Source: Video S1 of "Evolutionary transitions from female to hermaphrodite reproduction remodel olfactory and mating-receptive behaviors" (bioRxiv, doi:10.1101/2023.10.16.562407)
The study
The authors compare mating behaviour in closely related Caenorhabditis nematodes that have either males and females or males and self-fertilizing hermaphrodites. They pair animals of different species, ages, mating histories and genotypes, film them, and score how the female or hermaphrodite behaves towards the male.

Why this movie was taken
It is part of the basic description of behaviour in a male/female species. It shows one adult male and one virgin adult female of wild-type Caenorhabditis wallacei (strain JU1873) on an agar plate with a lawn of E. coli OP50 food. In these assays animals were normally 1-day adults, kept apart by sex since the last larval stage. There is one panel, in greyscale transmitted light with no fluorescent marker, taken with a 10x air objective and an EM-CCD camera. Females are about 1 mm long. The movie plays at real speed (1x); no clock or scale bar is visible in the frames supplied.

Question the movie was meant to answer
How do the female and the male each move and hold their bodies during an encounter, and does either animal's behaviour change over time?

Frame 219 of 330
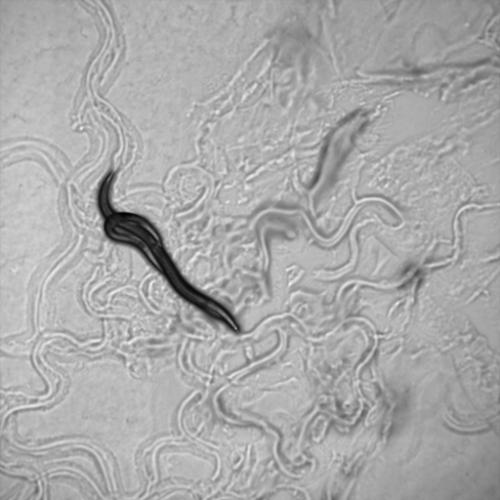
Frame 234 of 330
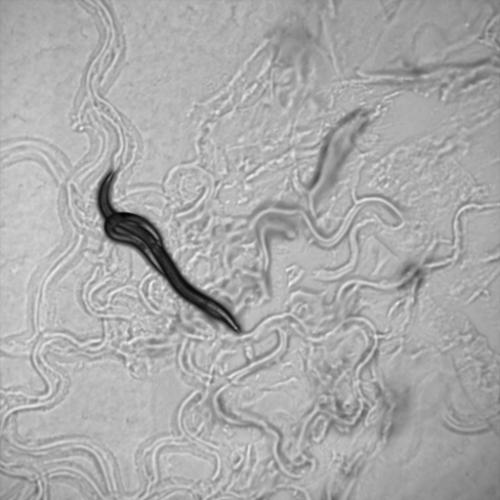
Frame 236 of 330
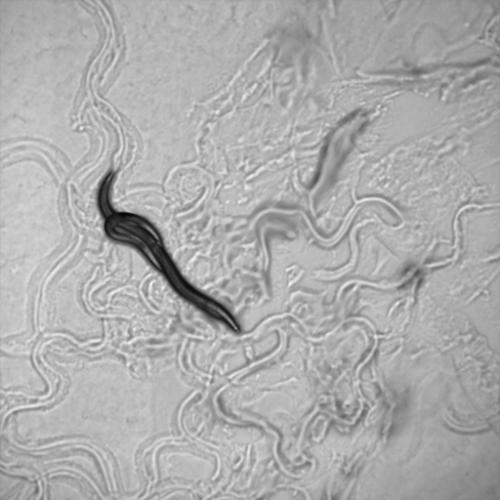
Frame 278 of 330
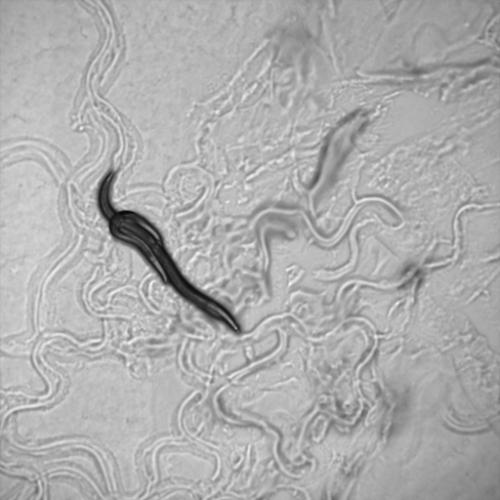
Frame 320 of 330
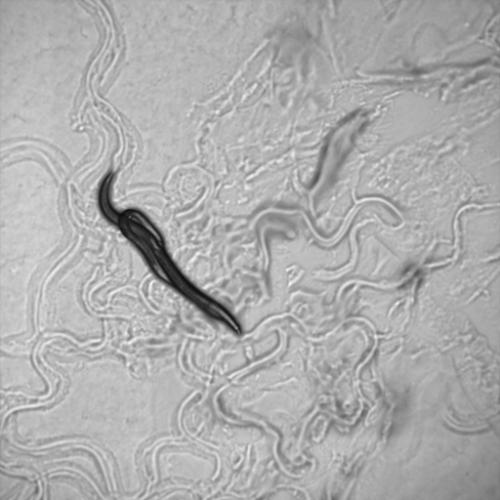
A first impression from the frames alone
The female changes from active crawling to sustained whole-body stillness, head included, once the male's tail settles near her midbody. Seen: she crawls forward and backward under the male until about 135, creeps until about 177, makes one last head movement at about 189-198, then keeps her head, bends and tail spike nearly fixed to the end, apart from small shifts. Her earlier near-pauses (for example near 43 and 106) were short and left her head moving. Established: immobility of females during mating has been reported in other male/female Caenorhabditis. Inference: the combined loss of head and body movement looks like a switch in behavioural state rather than a pause between crawling bouts. This is one pair without a control, and the movie ends before any recovery, so cause and duration stay open.

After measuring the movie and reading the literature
Female worm goes still during mating: already reported
A female worm that crawls while a male searches her body goes still from head to tail after his tail reaches her genital opening, which is the response the authors filmed this movie to show and call sedation.

What cannot be tested comes first. No movie shows a lone virgin female, a female courted without vulval contact, or recovery, so the trigger and duration of the stop in this animal are not established by the pixels.

What is seen is clear, in 1 of 1 C. wallacei pair. The female crawls forward and back while a male slides his tail along her. After his tail reaches her vulva she slows, straightens, makes a last head movement and lies still. In the still phase 90 of 90 ten-frame intervals show less outline change than the quietest moment of scanning (at most 0.046 against at least 0.118). The head tip moves a median 11 pixels per ten frames in 135-165 and 2 pixels, the noise of the method, in 201-300; the tail spike falls from 2.2 to 0. The background does not move, no frame repeats, and focus steps fall at other times. Against complete stillness, movement rises slightly after frame 300, with a tail-spike shift of 4-5 pixels, while the head stays still.

Other movies mostly agree. In S2, a C. nigoni pair, movement falls away, though early phone movement inflates the contrast and a small late rise occurs. S6 opens with the pseudofemale already in contact and is not simply still. In S3, a C. tropicalis hermaphrodite with a male, 0 of 315 ten-frame intervals fall below 0.1; the lowest is 0.155. Its noise and time base differ, so this is a comparison of kind.

The inferred change of behavioural state is the published conclusion. The paper names this movie as female sedation, shows the same pair in Figure 1B, and states that locomotion ceases and posture relaxes at vulval contact, as in C. remanei. Table 1 scores virgin C. nigoni 16 of 16, recently mated 7 of 18, C. elegans hermaphrodites 0 of 31. Restraint by the male is unlikely, since the free head is also still.

Three small points remain, each from this pair alone. The onset is gradual: in frames matching the 8 s panel the tail is at the vulva, yet she backs up for about another second and bends her head until about frame 198, some 7-8 s later at an inferred ten frames per second. The stillness filmed, about 13 s, is shorter than the authors' 30 s criterion. Sedation in C. wallacei is illustrated here but marked 'n.d.' in Table 1. An opened independent study also reports slowing of C. remanei and C. brenneri females on male contact. The finding is real, ordinary and already in the source.

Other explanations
1. Mechanical holding by the coiled, attached male (about 3% as main cause). For: his tail loop encircles her posterior half. Against: her head is free and also still; in S3 the hermaphrodite keeps moving with a male alongside, though it is not certain that his tail held her vulva there.
2. Ordinary spontaneous pause on food (about 2%). For: one animal, about 13 s, no lone-female control. Against: earlier lulls near frames 55 and 111 never fell below 0.118, against at most 0.046 later; C. nigoni virgins score 16/16.
3. Imaging artefact, repeated frames or focus change (under 1%). Against: no exact repeats, constant background noise, focus steps elsewhere.

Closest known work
Nearest opened: source preprint 10.1101/2023.10.16.562407 - same movie, same finding. Left as new: only a movement trace for this one pair and the gradual timing.
PMC12843523 (opened): C. remanei (21) and C. brenneri (16) females and sperm-less spe-26 C. elegans slow during male contact, wild-type C. elegans speed up; same direction, automated speed, but I saw no alignment to vulval contact in the passages read.
PMC2987753 (opened by keyword): returned only a citation of Garcia 2007.
PMC1855125 (Garcia, LeBoeuf and Koo 2007): could not be opened. As the source describes it, C. remanei females become quiescent when a male presses his tail to the vulva, through a soporific factor needing the male somatic gonad; same behaviour, different species.
PMC3704448 (Markert and Garcia 2013): could not be opened; known only as a citation.

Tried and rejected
Background subtraction with a high-percentile image failed because the pair stays in place; replaced by a fixed threshold. The first tail-spike tracker was clamped at a column limit and its near-zero values from frame 131 on are void; redone in a check. Head-tip positions before frame 135 in a check are unreliable because of a row cut-off, so early motion rests on outline change and images. My first draft said that S3 outline change never drops below 20% over ten frames; that was a minimum of block means, and the single lowest value is 0.155 (corrected). At a lag of 1 frame S3 values (minimum 0.017, 311 of 324 below 0.1) do not separate it from a pause, so longer lags are needed; S3 animals are smaller in the image, which raises its noise floor, its centre moved as little as 0.6 px over 10 frames at one point, and equal frame lags need not be equal seconds because it plays at 2x. S2 and S6 were measured by registered residuals only. S4 and S5 were not opened (chemotaxis assays). Pharyngeal pumping was not measured.

